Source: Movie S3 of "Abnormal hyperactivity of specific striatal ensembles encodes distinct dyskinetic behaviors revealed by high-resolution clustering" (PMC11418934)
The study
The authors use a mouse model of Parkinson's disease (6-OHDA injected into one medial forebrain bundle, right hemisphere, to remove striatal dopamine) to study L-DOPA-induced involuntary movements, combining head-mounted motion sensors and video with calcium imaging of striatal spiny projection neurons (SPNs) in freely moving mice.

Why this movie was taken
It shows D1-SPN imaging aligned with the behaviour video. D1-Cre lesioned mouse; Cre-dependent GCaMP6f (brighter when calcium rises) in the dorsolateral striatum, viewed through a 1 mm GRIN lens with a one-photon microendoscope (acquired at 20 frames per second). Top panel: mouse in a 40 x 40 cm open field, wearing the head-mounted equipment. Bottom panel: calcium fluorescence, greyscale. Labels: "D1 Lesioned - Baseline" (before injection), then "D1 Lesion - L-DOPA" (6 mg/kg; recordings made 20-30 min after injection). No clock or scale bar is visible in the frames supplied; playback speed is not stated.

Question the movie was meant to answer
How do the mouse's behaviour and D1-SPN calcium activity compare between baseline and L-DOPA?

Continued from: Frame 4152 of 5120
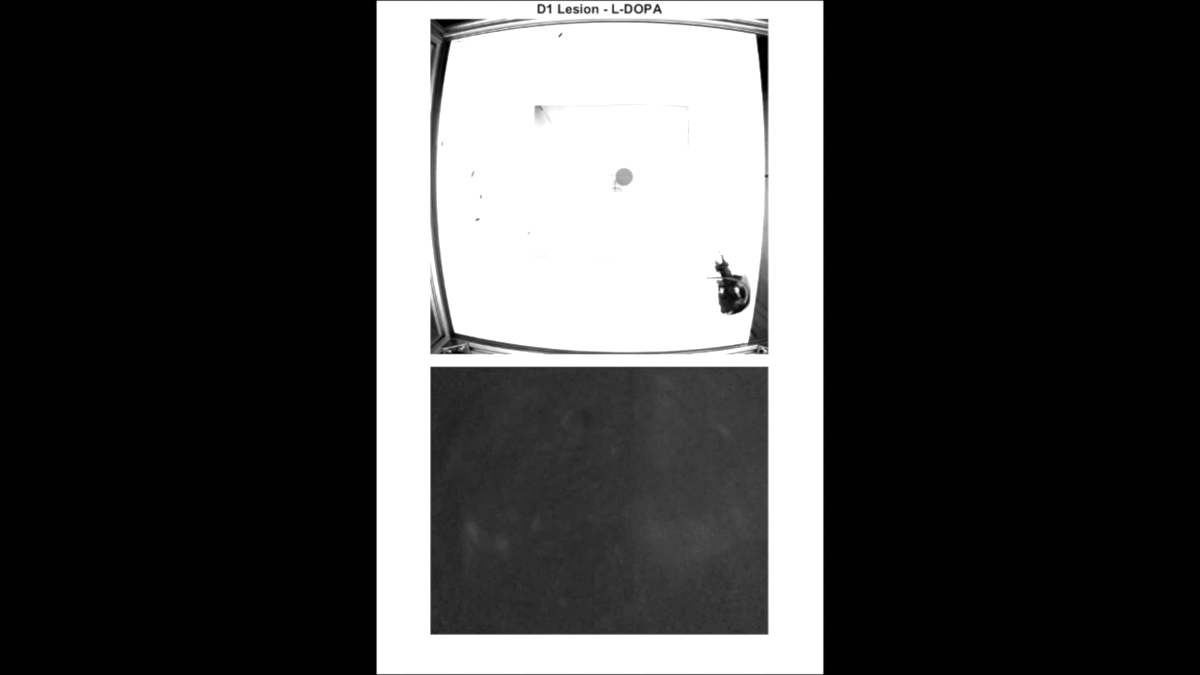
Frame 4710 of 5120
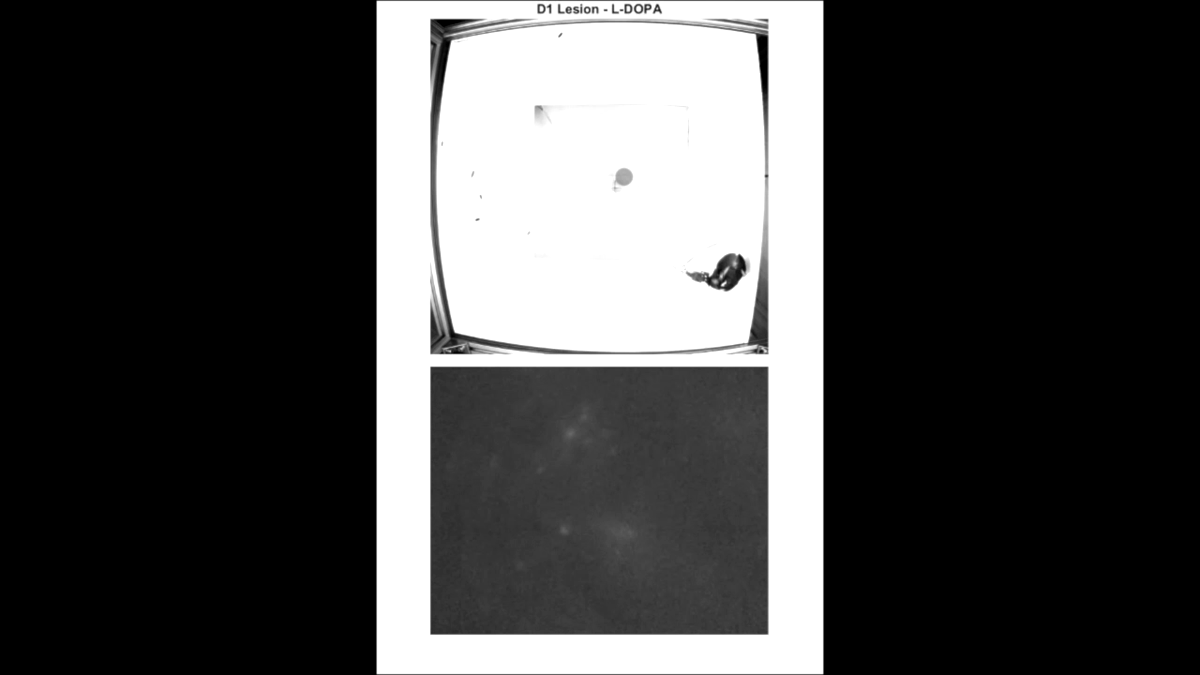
The D1-SPNs fire their broadest bursts of the recording so far, in changing ensembles that recur about every second or two. From a side haze, GCaMP6f rises at many compact sites on both sides of the field as one scored twist ends, then at other sites as the next begins. Late in that twist a very bright haze lights beyond the line with many spots, followed by a cell with fine processes, probably dendrites. Two more bursts fall within the following twist, the second with about twenty distinct sites, and another comes after a short near silence. Supersensitive D1 signalling probably lets phasic cortical or thalamic input reach threshold in more cells, without holding them active. Such bursts exceed the largest baseline ones only modestly but return far more often.

The mouse keeps turning in place, with the head reaching the arena side every 3.2 to 3.6 seconds. One whole turn can be followed: the tail swings to the arena side, the head passes under the wall side and reappears clockwise, a leftward rotation seen from below. The authors score axial dyskinesia in each turn as far as their annotation runs. Activity tends to be higher in these bouts than between them, but the difference is within what chance alignment could give.

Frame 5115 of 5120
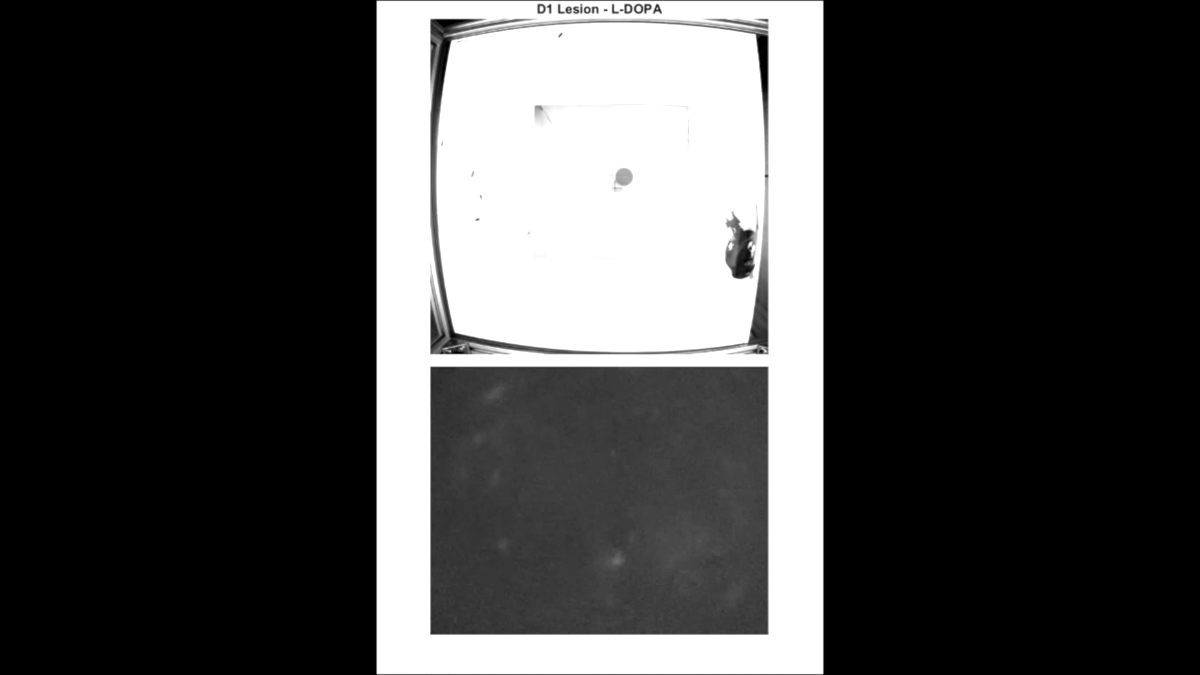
The D1-SPNs end the movie still firing in brief bursts, so L-DOPA has not locked this direct-pathway population into continuous activity. GCaMP6f rises with broad haze, again with an even brighter streak around the central line, then in compact sites that thin out; smaller bursts follow, then about a second of near silence, and another dispersed set closes the clip. Supersensitive D1 signalling probably increases responsiveness to changing cortical or thalamic input, while calcium clears between bursts.

The mouse keeps rotating, faster than at first: its head returns to the arena side after about 3.2 and then 2.4 seconds, against more than 5 at the start. Between sweeps it stretches upward along the wall, and it has shifted about 8 cm from the corner. Head and trunk reorient together and, where the sweep can be followed, leftward seen from below, as contralateral rotation requires.

Compared with baseline, travel has given way to turning on the spot, and recruitment is clearly greater. Over equal stretches of about 35 seconds, the typical share of the field lit by compact signals rose from 0.3% to 1.2%, and strong sites per view more than doubled. Image noise was similar, though the display scaling is not known.

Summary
D1-SPNs drive the direct pathway, which helps release movement. Cortical and thalamic input fires them, and dopamine acting on D1 receptors makes them more responsive to that input. At baseline (frames 705 to about 2800), the lesioned mouse walked along walls, paused, turned both ways and crossed the arena. Its D1-SPNs were near silent for long stretches, with isolated signals (1470) and a few broader bursts (about 2161, 2404 to 2413, 2530 and 2737) that faded within about a second. No burst type matched walking, turning or starting consistently.

The movie then skips to 20 minutes after L-DOPA (title card, 2811), so drug onset is unseen. From 3036 to 5115 the mouse stayed in or near one corner and turned on the spot. Its head came out to the arena side nine times in about 35 seconds, at intervals that shortened from about 5.3 to 2.4 seconds. The camera looks up through the floor, so these clockwise sweeps are leftward, away from the lesioned hemisphere, if the image was not flipped. GCaMP6f rose in recurring bursts, broadest near 3340, 4400 and 4600, with quiet gaps between. Supersensitive D1 signalling probably made these cells easier to recruit without holding them active.

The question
Behaviour changes from travel (705, 1470, 2530) to contralateral rotation with a rounded, twisted trunk (3036 to 5115). In Movie S2, which shows the same stretch, the authors score axial dyskinesia in each of the first six bouts and limb dyskinesia in four, so grooming alone does not explain it. The contralateral switch agrees with other lesioned mice [PMC12080562].

D1-SPN activity is more widespread and frequent under L-DOPA. Over equal stretches, the median share of the field lit by compact signals rose from 0.3% to 1.2%, and strong sites per view from 2.3 to 5.4. The largest baseline bursts came close to the L-DOPA ones (3.3% against 4.0%), so the change is mainly in how often bursts occur. In the paper's movie of indirect-pathway cells, the same measure fell after L-DOPA, so the rise is not a general effect of the drug or the display. Other work found the same opposite shift, with about ten times more active direct-pathway cells [PMC8163504]. One mouse per cell type and unknown display scaling limit the comparison.

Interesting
1. Successive bursts recruit mostly different sites, before and after L-DOPA: activity patterns of separate bursts are almost uncorrelated. Yet single sites reappear about three times more often than chance, so turnover is large but not complete. D1-SPNs may share recruitment among many cells, or finer movements may select them. I am fairly sure of the turnover. Test by tracking extracted cells across both sessions and matching ensembles to motion-sensor data.

2. Bursts are only loosely tied to scored dyskinesia. On average the lit area roughly tripled within half a second of an axial bout's start (clearest at 3565), but one bout with limb movements was quiet (about 3865 to 3950) and an intense burst fell between bouts (about 4033). The overall difference is within chance. Dopamine may raise responsiveness while cortical or thalamic input sets timing. Test with many more scored bouts, and by silencing either input during imaging.

3. Some sources show fine branches (2134, 2440, 2494, 2665 and around 4429), as if calcium also rises in dendrites. In SPNs this can affect plasticity, which might contribute to dyskinesia. I have low to moderate confidence: vessels, axons or tissue motion could look similar. Test with sparse labelling and two-photon imaging of dendrites before and after L-DOPA.

